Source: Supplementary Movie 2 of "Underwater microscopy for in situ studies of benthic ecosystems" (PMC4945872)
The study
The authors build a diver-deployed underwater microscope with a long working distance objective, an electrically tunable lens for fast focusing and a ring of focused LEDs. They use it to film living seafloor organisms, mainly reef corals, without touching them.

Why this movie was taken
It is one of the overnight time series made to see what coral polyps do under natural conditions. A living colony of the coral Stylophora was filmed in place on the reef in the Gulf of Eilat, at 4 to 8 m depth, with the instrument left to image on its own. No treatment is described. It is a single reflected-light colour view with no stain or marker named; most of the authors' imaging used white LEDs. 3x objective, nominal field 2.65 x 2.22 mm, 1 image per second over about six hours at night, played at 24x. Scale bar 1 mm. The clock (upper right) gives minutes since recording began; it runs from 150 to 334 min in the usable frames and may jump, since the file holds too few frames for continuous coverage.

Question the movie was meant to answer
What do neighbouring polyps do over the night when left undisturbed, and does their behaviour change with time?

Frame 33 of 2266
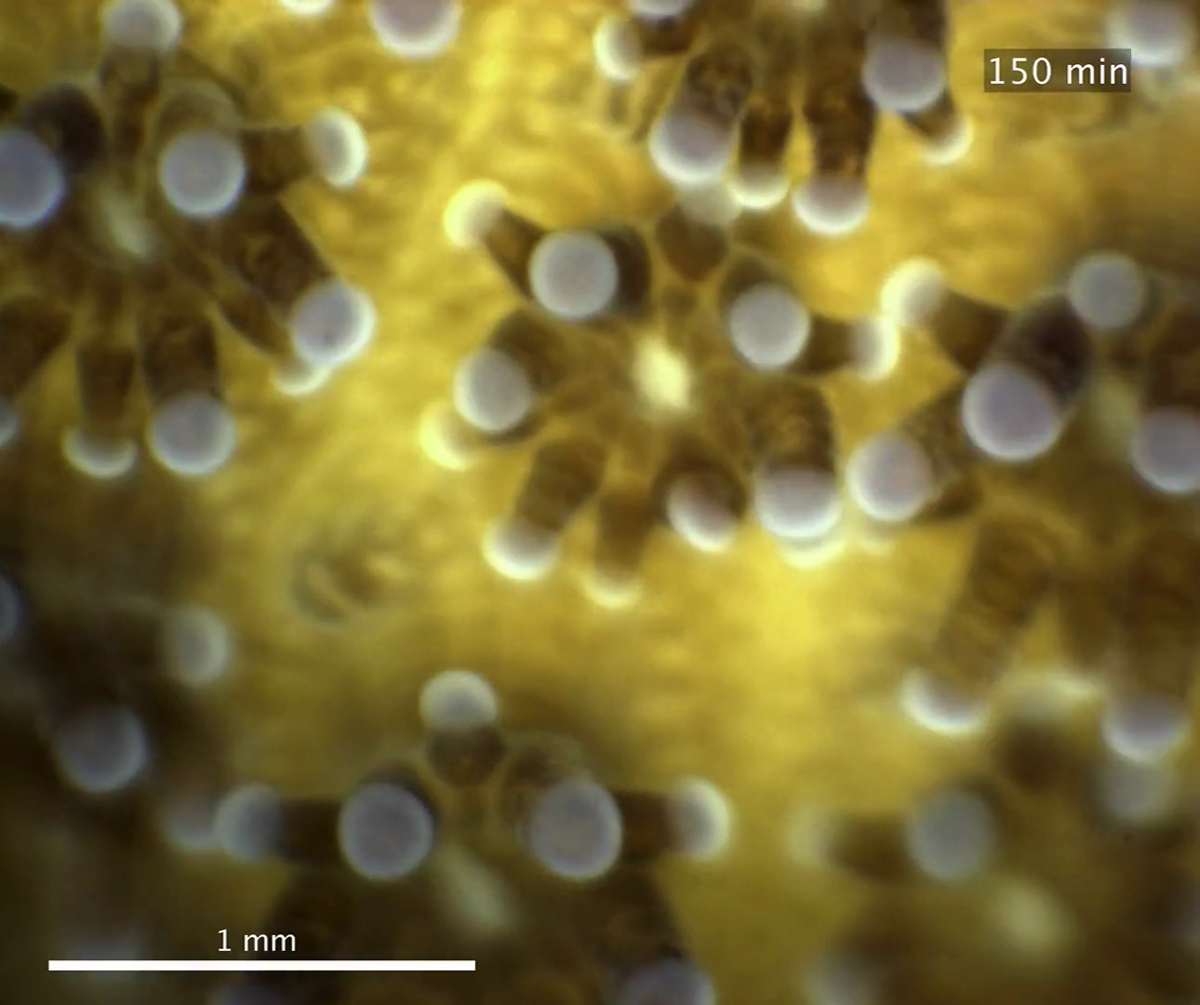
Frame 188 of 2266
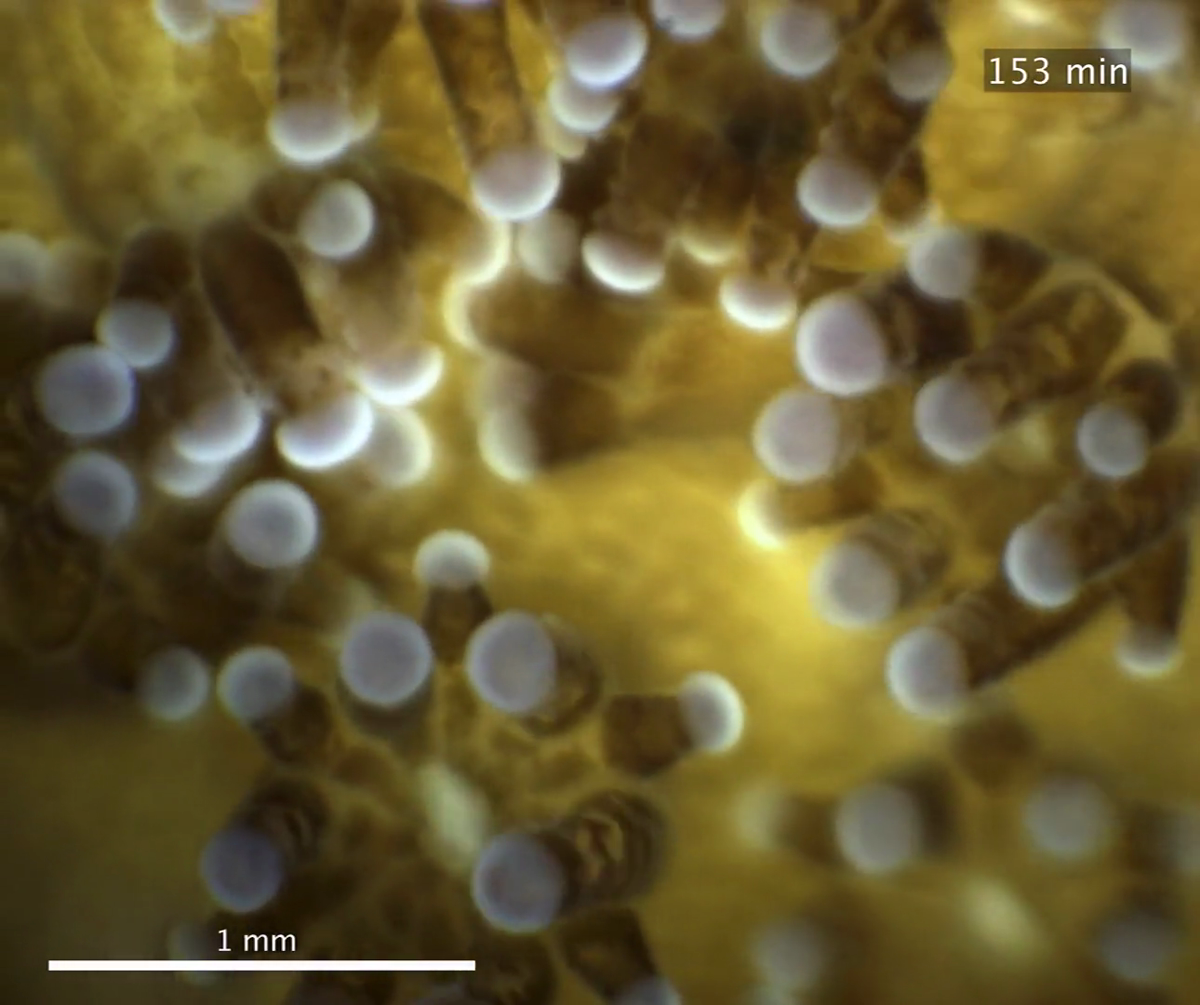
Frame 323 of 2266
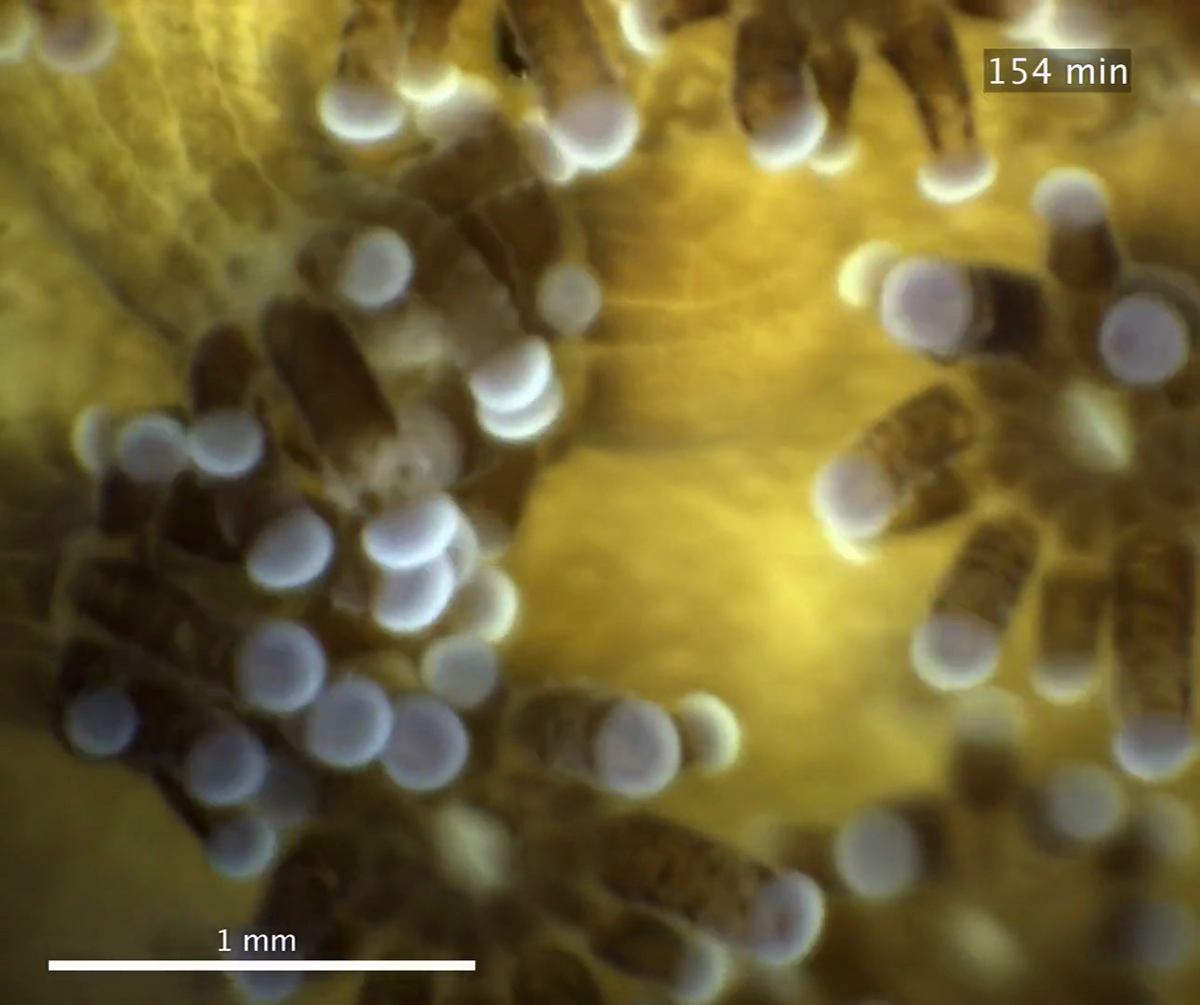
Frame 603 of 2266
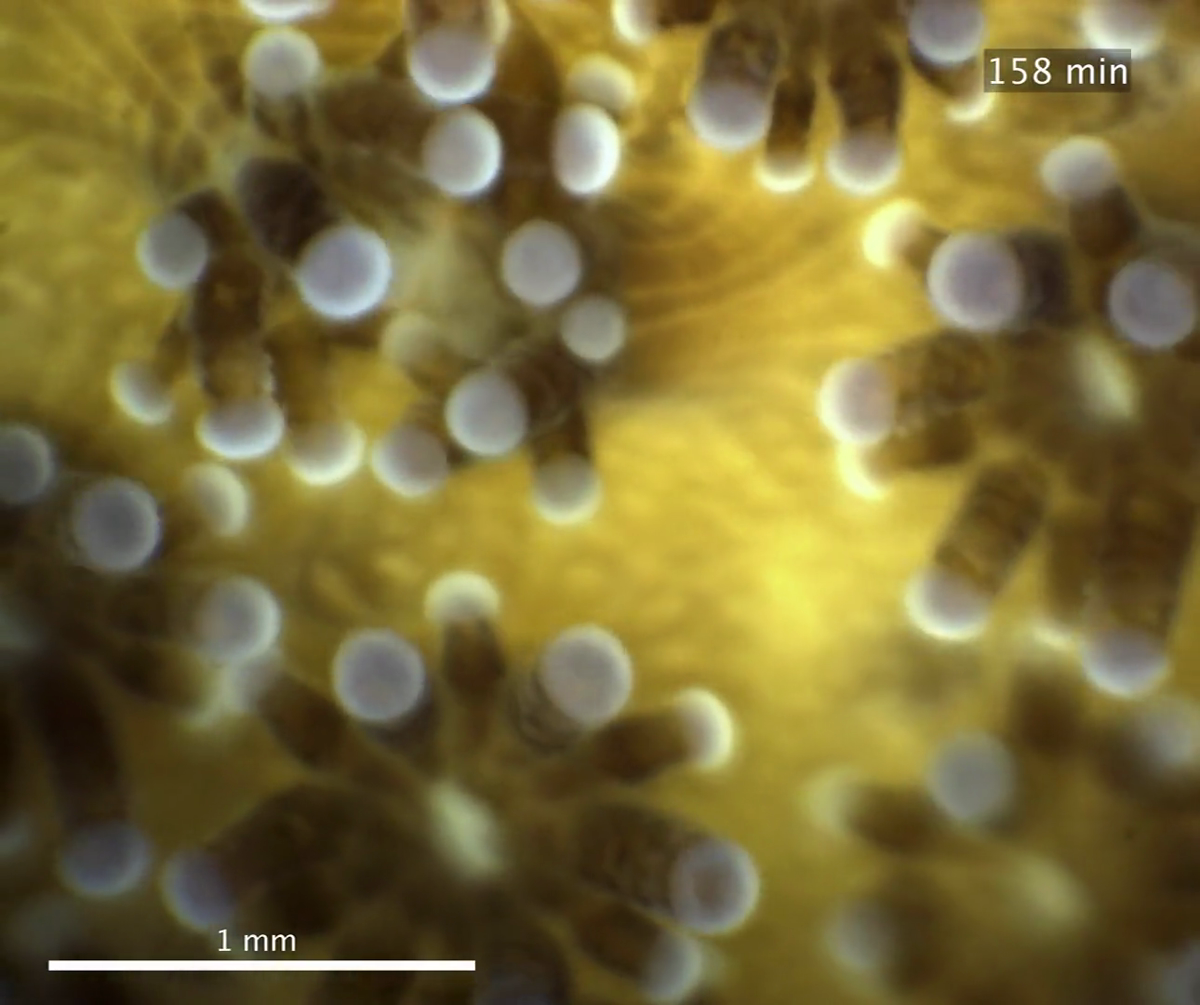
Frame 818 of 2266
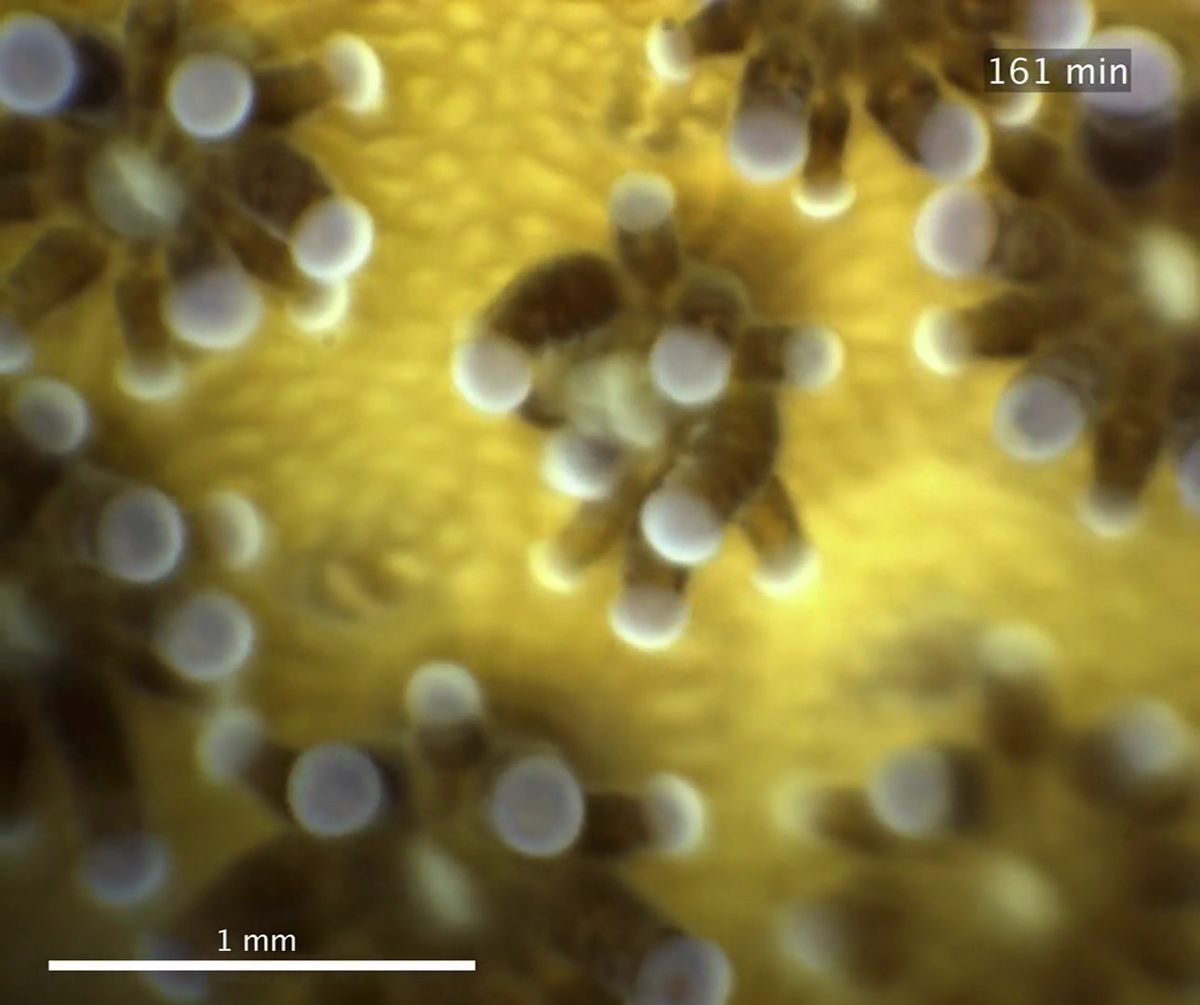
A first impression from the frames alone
Neighbouring clonemates bow together and interlock crowns, with mouth regions facing or nearly touching, for minutes without withdrawing. Seen: the central and upper-left polyps bow together late in minute 151. Their tentacles form one ring around a shared pale area, and their oral discs part late in minute 158. At 320-323 min the central and right-hand polyps do the same, and two pale mouth regions nearly adjoin at 322 min. Both pairs then reopen with no damage or closure. Established: polyps of one colony are already joined through coenosarc tissue and gut canals, so a mouth-level route would seem redundant. Inference: this is a distinct social or feeding behaviour, an embrace that may exchange gut fluid, mucus, particles or microbes, rather than swaying, withdrawal or fighting. The background names no such behaviour.

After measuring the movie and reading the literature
Coral 'polyp kissing': real, and already named
Neighbouring polyps of one coral colony lean together at night, lock tentacle crowns and bring their mouths together for minutes before reopening, which is the behaviour the source paper named 'polyp kissing' and made this movie to show.

What cannot be tested comes first. These polyps were filmed from above in one focal plane, without tracer or inert control. Whether mouths seal, whether anything passes, and what triggers the behaviour stay open.

What is seen agrees with the first reader. The centre polyp and its upper-left neighbour, with others at first, come together within about 3 s (frames 93-97). They settle into a pair with one ring of tentacles around a pale centre. That centre splits into two pale cones at 605-613, after about 6.8 min at 0.8 s per frame. Later the centre and right polyps join for about 2.3 min. For about 55 s two protruding mouths lie side by side, then part. Across the movie, crowns interlock in 4 of 4 clips and mouths are seen side by side in 3 of 4, sharply in only one. The lower-right case is blurred and the top-left case shows no mouths. The authors chose the clips, so these are not rates.

Bare tissue between the first pair falls from 0.55 to 0.05 and returns to 0.69. On the side that the centre polyp leaves in the second episode it goes from 0.47 to 0.99 and back to 0.42. Against shifted windows these changes are unusual (0.01 and 0.06 of shifts match), though the second is weaker and events are few. Other polyps do move: in the second episode the upper-left, left and bottom polyps sweep too. Only the lower-right polyp keeps its place. The case against surge therefore rests on two neighbours holding an opposed lean for minutes, not on stillness elsewhere.

One of four other movies repeats the pairing: in the lab, from the side, a polyp bends to a neighbour loaded with brine shrimp and crowns mesh (Figure 4a-c). The mouths are hidden. The fight movies are weak controls.

None of this is new. The paper presents Movie 2 as a 'previously undescribed behaviour' in which polyps 'periodically connected their gastrovascular openings', 'likely exchanging materials', and names it 'polyp kissing'. Its figures and supplement do not count it. Searches found no test of transfer. The observation is confirmed. The interpretation is largely the authors' own: pairing and mouth apposition are supported, exchange is untested.

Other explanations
1. Passive swaying by surge (about 0.05). For: constant jitter, and left, bottom and upper-left polyps move strongly during episode 2. Against: neighbours lean in opposite directions, held for minutes, while those sweeps last seconds.
2. Projection only, crowns or mouths at different heights (about 0.15 for mouth contact). For: single top view, clip 4 unresolved. Against: two mouth cones in the same focus, separating visibly.
3. Communal digestion, mouth contact incidental (about 0.5 as motive; compatible with the best explanation). For: abrupt multi-polyp start, Movie 1, the paper's note on possible plankton capture. Against: no prey seen taken. A dark object passes at frame 289 outside the crowns, after the start, and one lies beside the lower-right pair at 981; neither is identified.
4. Fighting or withdrawal (about 0.01). Same colony, no filaments seen, reopening without visible damage.
5. Splice artefact (about 0). Title cards lie outside both episodes.

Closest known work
PMC4945872 (source; opened by passages): same movie, same behaviour, same proposal of exchange. Nothing is left as new except the untested guess that mucus or microbes are part of the cargo. No other paper was opened. Listings only: PMC10243894 (internal polyp canals in corals) and PMC11460067 (microbes of the coral gut cavity); neither listing describes mouth-to-mouth contact. Four searches found no independent test of transfer.

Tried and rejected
Title-card cuts: none inside either episode. Whole-field surge: does not explain the opposed, held lean, though my first wording that others hold position was too wide and now covers only the lower-right polyp. Visible cargo at start and parting: none resolved in kept frames (every fourth), which cannot exclude fluid or small particles. A pale blob with a bright rim by the upper-left mouth at 613-629 may be a tentacle tip or mouth tissue; not read as cargo.

